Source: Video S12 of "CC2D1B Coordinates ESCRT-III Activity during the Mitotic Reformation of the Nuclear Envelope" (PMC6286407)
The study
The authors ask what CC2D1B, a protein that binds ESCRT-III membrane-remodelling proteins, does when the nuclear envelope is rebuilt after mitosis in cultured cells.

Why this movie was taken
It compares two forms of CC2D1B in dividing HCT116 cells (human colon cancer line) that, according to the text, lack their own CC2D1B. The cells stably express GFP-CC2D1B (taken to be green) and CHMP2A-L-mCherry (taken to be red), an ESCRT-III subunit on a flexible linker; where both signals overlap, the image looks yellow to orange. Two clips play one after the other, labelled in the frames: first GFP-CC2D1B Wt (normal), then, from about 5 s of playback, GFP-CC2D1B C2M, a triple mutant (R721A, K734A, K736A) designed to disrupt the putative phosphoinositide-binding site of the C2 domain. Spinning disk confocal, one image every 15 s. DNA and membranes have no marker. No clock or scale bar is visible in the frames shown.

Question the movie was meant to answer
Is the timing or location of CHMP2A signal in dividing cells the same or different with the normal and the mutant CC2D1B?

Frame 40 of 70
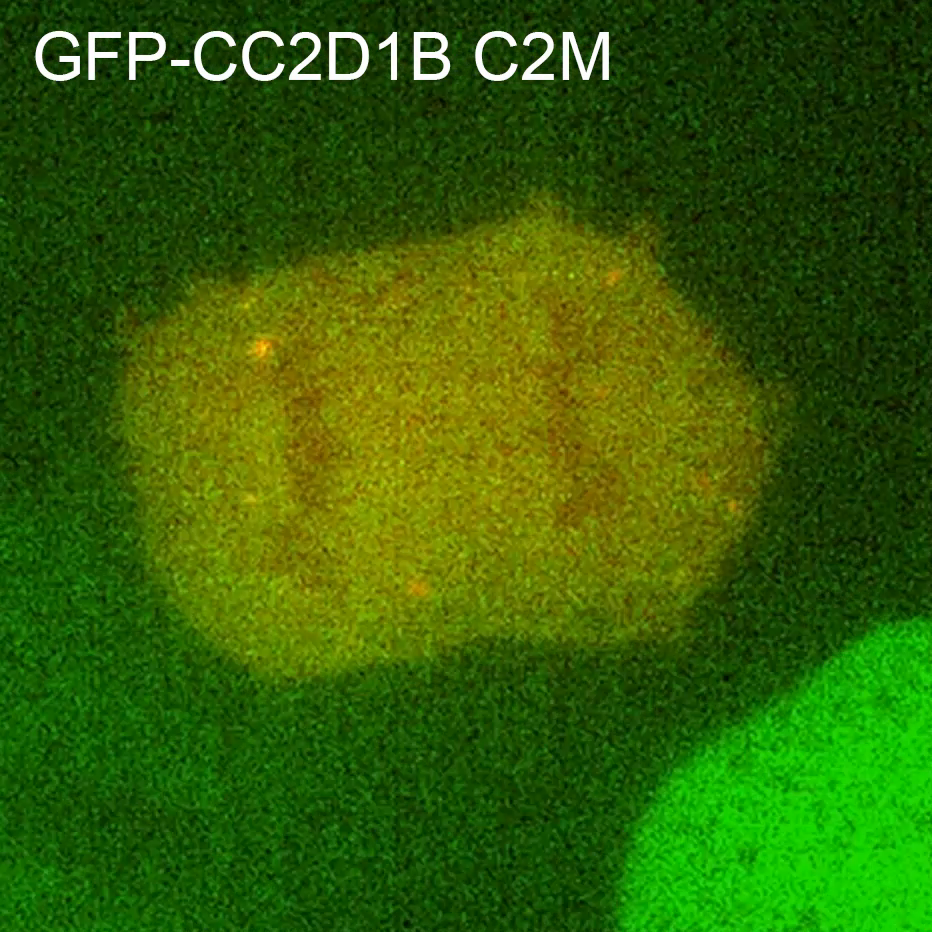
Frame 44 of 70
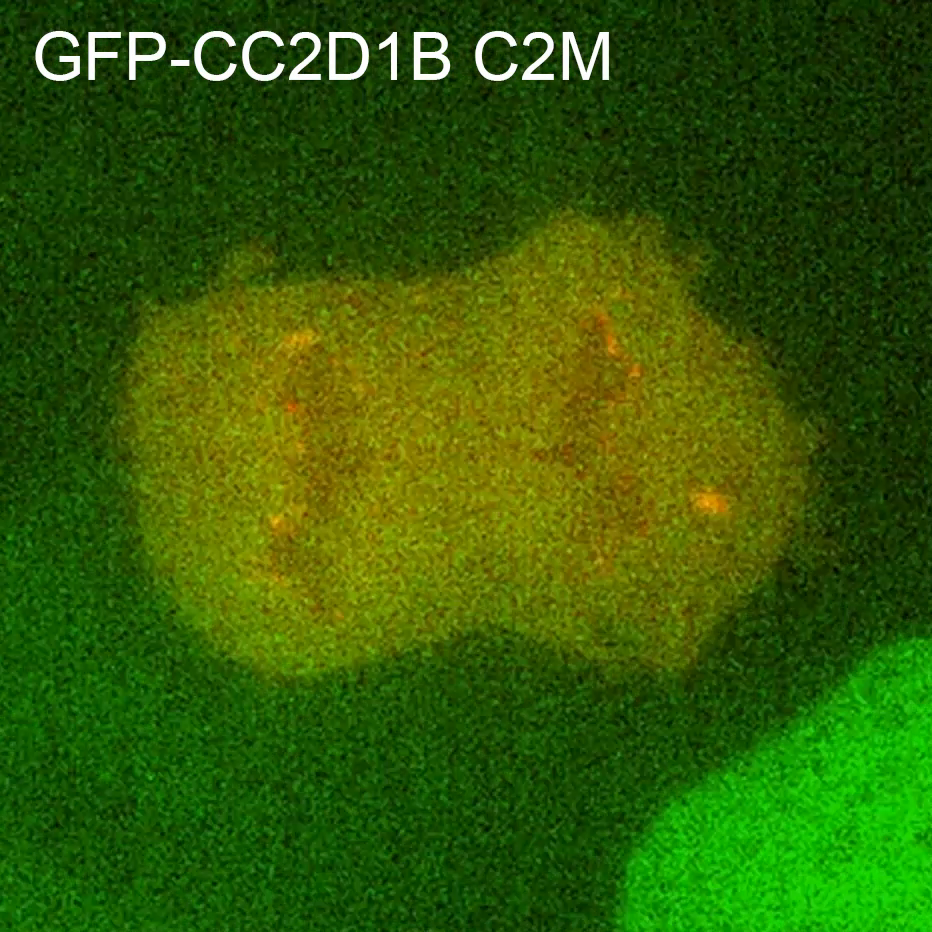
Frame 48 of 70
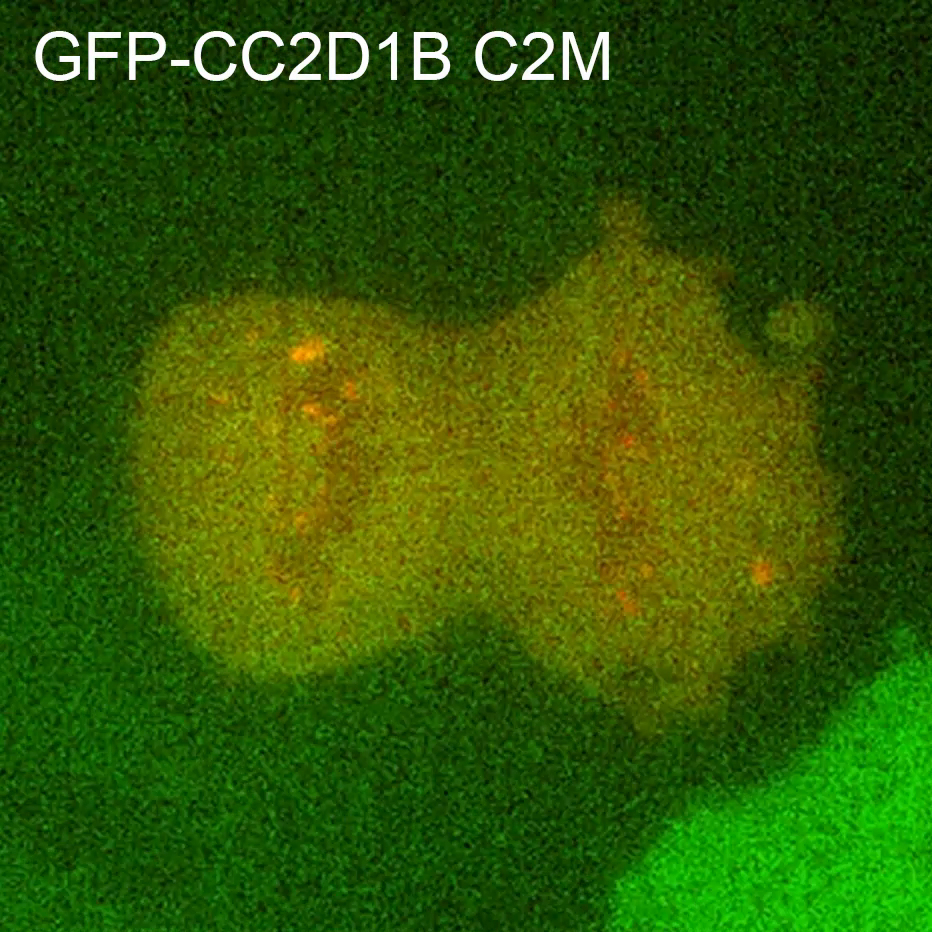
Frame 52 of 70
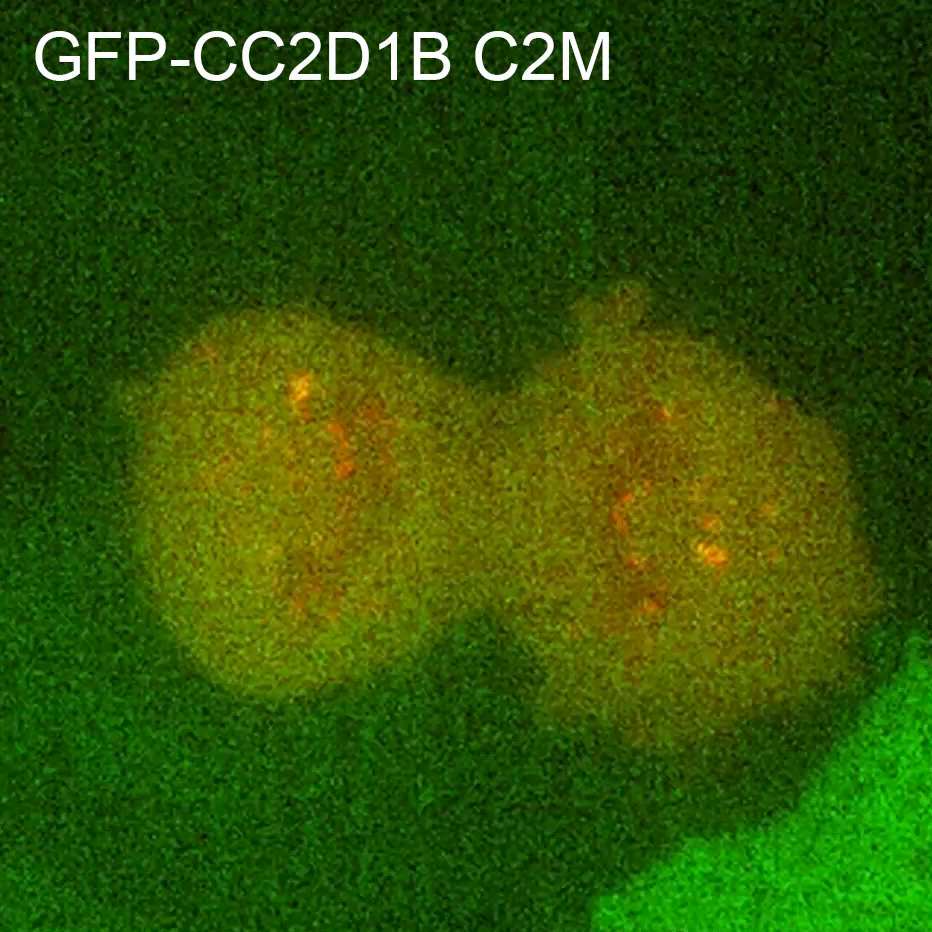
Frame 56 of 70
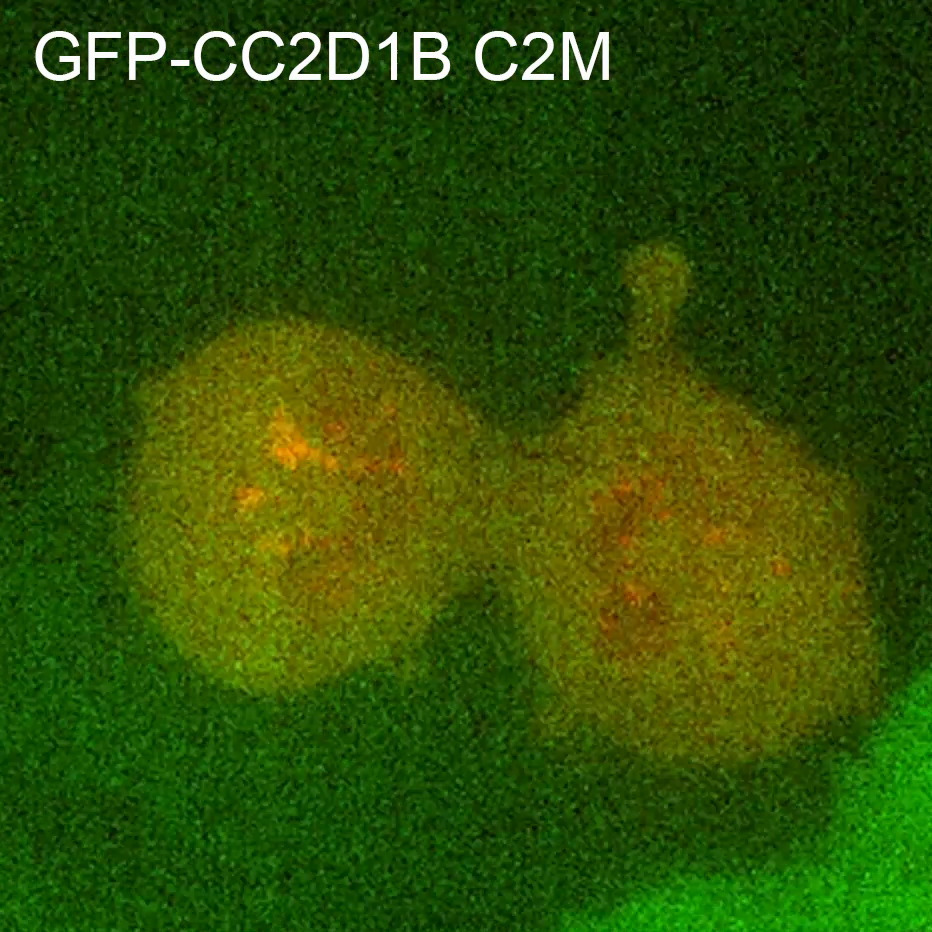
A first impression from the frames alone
Mutant CC2D1B is lost from envelope foci but not from bodies away from the chromatin. Seen: CHMP2A lines and arcs on the mutant cell's chromatin (clearest at frames 50-54) contain little CC2D1B, while poleward bodies in the same exposures contain both proteins. In the normal cell, many envelope foci contain both. My earlier comparison put the mutant at about half the normal CC2D1B signal at envelope foci of similar CHMP2A brightness. The off-chromatin bodies act as an internal control against generally dim GFP. Inference: the C2 site may hold CC2D1B on envelope membrane, while ESCRT-III binding or another lipid suffices on the other bodies. If so, CHMP2A can polymerise at the envelope without stable CC2D1B there.

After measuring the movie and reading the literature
Lipid-site mutant CC2D1B is sparse at envelope foci
In one dividing cell, CC2D1B with a damaged lipid-binding site is only about half as enriched as the normal protein on CHMP2A spots at the re-forming nuclear envelope, as the authors' own work already implies, while the claim that spots away from the chromosomes are spared falls just short of certain.

Two tests this finding needs could not be passed: the within-cell comparison of bodies with envelope foci reaches zero, and the proposed cause, lipid against CHMP4 binding, cannot be tested because neither was imaged. Each form is represented by one cell.

After mitosis, ESCRT-III foci containing CHMP2A appear where the nuclear envelope closes around chromosomes. The reader saw mutant CC2D1B missing from those foci but present on CHMP2A bodies nearer the poles.

The first part is real in these cells. I found foci in red only, measured green excess, and corrected each with spot-free positions at the same distance from chromatin. Normal envelope foci have a normalised ratio of 0.62 (32 tracks), mutant foci 0.35 (29 tracks); the difference is 0.26 (0.14-0.40), with both daughters agreeing. The reader's "about half" stands. The video codec mixes red into green, by up to 0.19 in the mutant clip against a raw 0.18 on its envelope foci, so no enrichment at all is possible. Even so, the loss is not uniform: 12 of 29 mutant envelope tracks exceed 0.45, and three very bright spot-frames read 0.59. "Sparse" is safer than "lost"; I saw no evidence of arrival followed by departure.

The second part is only suggestive. Mutant bodies read 0.46 (80 tracks). Their gap to the envelope is 0.10 (-0.01 to 0.22), and 0.14 and 0.05 in the two daughters, neither significant. Foci 8-20 px out are as low as the envelope (0.31), against a simple on/off split. Normal bodies read 0.54; the difference from mutant bodies is significant by frame block but not by track. In favour, averaged bodies keep green on their flanks where envelope foci do not. The bodies do show that GFP could be detected in this cell, but they are not a clean internal control.

Video S5 repeats the envelope loss in one more cell per form, up to 11 foci per sampled frame against 0-1. It shows no mutant bodies, but has no CHMP2A channel.

The paper already reports abrogated recruitment of the mutant (Fig 3F) and unchanged CHMP2A timing (Fig 4I); CHMP2A also assembles after CC2D1B silencing (Fig 4C). So CHMP2A assembly without stable CC2D1B is not new. Figs S4H-I, the stills of this experiment, were not available. Fly work shows ESCRT-III can draw LGD1 (CC2D1B) to endosomes, making a second route plausible but untested. What would remain new, body sparing, needs raw channels from many expression-matched cells.

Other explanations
1. Video chroma loss copies red into green. For: noise correlation 0.71-0.97; green spots narrower than red in the mutant. It only adds green, so it cannot cause the loss; it can supply most residual green on the mutant envelope. Contributor 0.7; sole source of the body signal 0.25.
2. Dark chromatin lowers green under envelope foci. For: control positions on mutant chromatin read -0.9. Against: distance-matched controls leave the normal/mutant gap. Sole cause of that gap <0.05; of the body/envelope gap 0.3.
3. Lower expression, bleaching or display contrast in the mutant clip. Cytosolic green is similar (normal 55 to 47, mutant 59 to 43) and ratios are normalised; but the mutant bodies are also somewhat lower (0.46 against 0.54), so part of the gap may be general. Whole gap 0.07; part of it 0.3.
4. Bodies are aggregates of over-expressed tagged CHMP2A or endosomes that trap CC2D1B. For: also in the normal cell, inconspicuous in Video S10. Not excluded, 0.4.
5. Bodies are misplaced envelope/ER ESCRT-III. No membrane marker; cannot tell, 0.3.
6. Cell-to-cell variation, one cell per form. Against: S5 repeats the loss and the paper states it generally. 0.05 for the loss; 0.4 for the body/envelope gap.

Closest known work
Nearest: PMC6286407 (source, opened). Same: mutant not recruited to the envelope, CHMP2A recruited all the same. Left as new: only the possible partial sparing of off-chromatin bodies, not established here. PMC7754597 (opened, passages): Lgd and LGD1 (CC2D1B) accumulate with dominant-negative Shrub-GFP on fly endosomes, so ESCRT-III can recruit this family to another membrane; differs in organelle and organism, and no C2 point mutant in the passages read. PMC11275157 (opened, keyword passages): DM14 domains; no C2-mutant localisation found. PMC8324300 (opened, passages): extra-envelope CHMP7/LEM2 clusters at mitotic exit, a candidate kind for the bodies; CC2D1B not in the passages returned. PMC4697852, PMC9320689, PMC5069351: abstracts only.

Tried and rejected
Full-resolution run gave no output; rerun at half resolution, where the first chromatin mask included dark cell-edge patches in the mutant and was boxed to the chromatin plates. Uncorrected ratios replaced by distance-matched ones. Spot-frames are not independent, so tracks were added; this made normal minus mutant bodies non-significant. Timing of loss: too noisy per frame, no claim. Pixel-scale colocalisation dropped because of codec cross-talk. Channel misregistration rejected. Dominance by one bright body rejected. Not possible here: raw channels, more cells, CHMP4/lipid/membrane markers.

